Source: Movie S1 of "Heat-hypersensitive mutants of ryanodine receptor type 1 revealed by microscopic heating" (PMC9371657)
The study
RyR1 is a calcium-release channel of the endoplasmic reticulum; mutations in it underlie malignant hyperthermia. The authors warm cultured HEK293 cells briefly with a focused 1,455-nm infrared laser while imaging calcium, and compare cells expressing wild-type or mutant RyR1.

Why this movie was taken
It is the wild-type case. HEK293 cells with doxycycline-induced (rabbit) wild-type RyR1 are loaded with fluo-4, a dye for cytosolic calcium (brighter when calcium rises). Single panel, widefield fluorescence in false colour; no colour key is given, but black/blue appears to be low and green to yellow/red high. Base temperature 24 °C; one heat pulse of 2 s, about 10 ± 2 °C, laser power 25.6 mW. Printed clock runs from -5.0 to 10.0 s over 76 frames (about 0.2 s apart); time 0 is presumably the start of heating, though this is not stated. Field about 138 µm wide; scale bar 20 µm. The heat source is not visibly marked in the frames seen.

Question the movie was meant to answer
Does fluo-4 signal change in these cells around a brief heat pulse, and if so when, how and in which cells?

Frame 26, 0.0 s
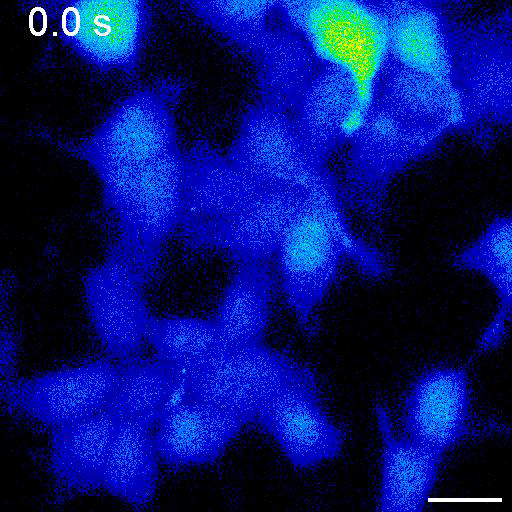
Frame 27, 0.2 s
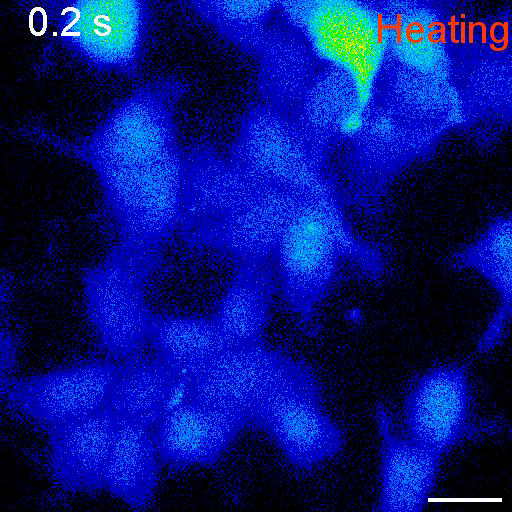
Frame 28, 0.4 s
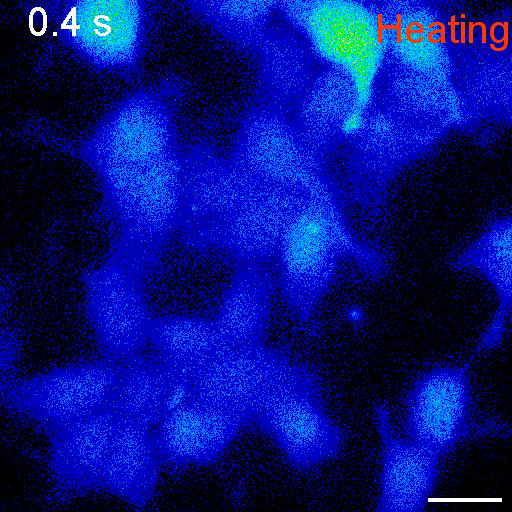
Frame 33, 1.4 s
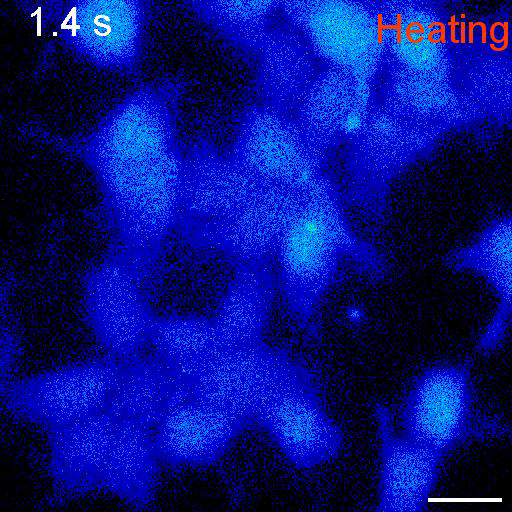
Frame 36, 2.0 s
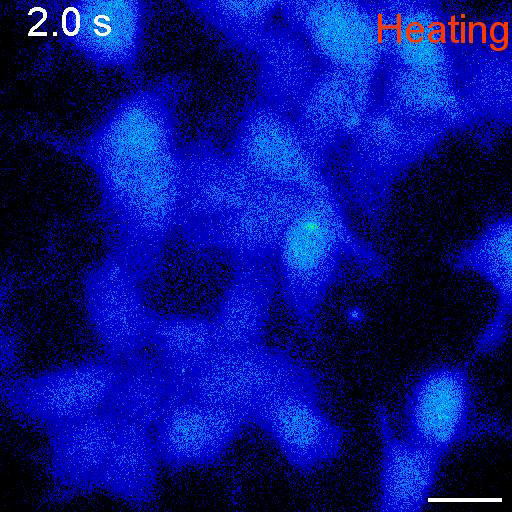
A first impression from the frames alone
Heating onset switches one high-signal cell, far from the source, to its neighbours' level, and it stays there. Seen: the cell holds nearly steady for 5 s, then falls from the first heated frame (about 10% at 0.2 s, about a quarter at 0.4 s, about 60% by 1.4 s). It stops near its neighbours' level and does not recover in 8 s of cooling. Cells much nearer the focus dip only about 5%. Established: fluo-4 dims when warm and SERCA/PMCA speed up with warming, but both effects should reverse on cooling. Inference: the irreversibility suggests two stable calcium states, a leaky or entry-driven high state and a low state, with brief pump acceleration or closure of an entry pathway tipping the cell to the low one. Heat would then act as a reset of wild-type cells instead of a trigger. Levelling off at the neighbours' level fits this better than lysis, which should empty the cell further. Chance timing or dye loss in one unhealthy cell remains possible.

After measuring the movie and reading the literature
Brief heat ends a cell's high-calcium episode
When the dish is briefly warmed, one cell with unusually high calcium signal drops to about its neighbours' level and stays there for the 8 s left in the movie; the paper itself describes the same response in other high-calcium cells and attributes it to faster calcium pumping.

The observation is real, in one cell. A wild-type cell about 73 µm from the laser starts roughly twice as bright as its neighbours, declines about 1% per second, then breaks downward at the first heated frame. It falls with a time constant near 0.66 s, levels off 55% lower and does not recover by 10 s. The image does not move and the background is flat.

What could not be tested comes first: there is no second dye, no pump blocker and no unheated bright wild-type cell. The mechanism is therefore inferred.

The timing is not chance. Of 26 sites in the field, 5 fall by more than a quarter across heating, all lastingly; none does so before or after. Two of the five belong to this cell; the rest are three other cells or structures, one of which was brightening before heat. Yet two other bright cells end higher than they began, so brightness alone does not predict a fall. The place is not cool either: roughly 8 °C of warming.

The likeliest account is that warming speeds removal of calcium and cuts short a high-calcium episode, so there is nothing to return to on cooling. In Movie S3 (Q156K) a bright, rising cell with a process falls, stays low until about 8 s and then brightens again, so it had kept its dye. An oscillating wild-type trace in SI Fig. S7 does the same. An unheated Q156K transient takes about 10 s to decline, far slower than here. Evidence pulls the other way too: none of 51 unheated wild-type traces shows such a transient, one steady S3 cell also fell 45%, and all 8 sites in S4 fell but rebounded.

The first reader was right that quenching cannot explain a lasting fall. The two-stable-states idea is not supported: eight seconds cannot tell a stable state from a pause between transients. Dye loss stays possible for this cell, since its tip empties last.

The paper already has this. Its Results mention the fall in wild-type cells in Fig. 2A and Movie S1 and name SERCA; Fig. 2A shows this cell dimming. Its Discussion describes bright, oscillating Q156K cells that fall in heat and do not return, and uses that to argue against quenching. Only this cell's trace seems absent from the plots, with no exclusion rule in Methods. That is a small gap, not a finding. Longer recordings with a second dye would settle the rest.

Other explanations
1) Two stable calcium states, heat tipping the cell to the low one: 8%. For: plateau before, no return in 8 s, rarity of WT transients. Against: 8 s is too short to show stability; similar cells re-rise; no state switch was tested. 2) Membrane rupture or dye loss: 8%. For: no return; thin tip empties last. Against: flat residual at 2.97, body outline kept, other sites fall in the same 2 s, S3 analogue regains signal. Not excluded for this cell without a second dye. 3) Chance end of a transient: 4%. For: slow prior decline. Against: 0 of 26 sites fall this fast without heat; abrupt break at onset. 4) Other causes of the fall, such as PMCA or closure of an entry channel: 4% as the main driver; not separable here. 5) Quenching, focus or display scaling: 1%. Against: no return, no drift, median site changes 4%; quenching may add to the small reversible dips.

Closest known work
PMC9371657 (the source; the only paper opened): same event, same explanation. What is left as new: only that one WT cell, pictured in Fig. 2A, shows the lasting fall that the paper argues from Q156K. The authors' earlier heat-pulse work (their refs 11, 21; WI-38 and HeLa), cited for SERCA activation, was not found or opened. Not opened, abstracts only: PMC7819936 (trout SERCA activity rises with warming; enzyme, not living cells); PMC9393153 and PMC8105372 (infrared pulses evoke calcium rises in neurons; opposite sign). Six searches gave nothing closer.

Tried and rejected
Drift (none); laser scatter or display rescaling (background flat); quenching as main cause (no return). "Brighter cells fall more": r = -0.67 in S1 but rests mainly on one cell and its parts, and r is near 0 in S2, S3 and S4, so not claimed. Sites are local maxima, not segmented cells. Colour-to-intensity conversion is coarse (mean residual 26 RGB units in S1, 7 in S3), so percentages are approximate; timing and direction are clear by eye.

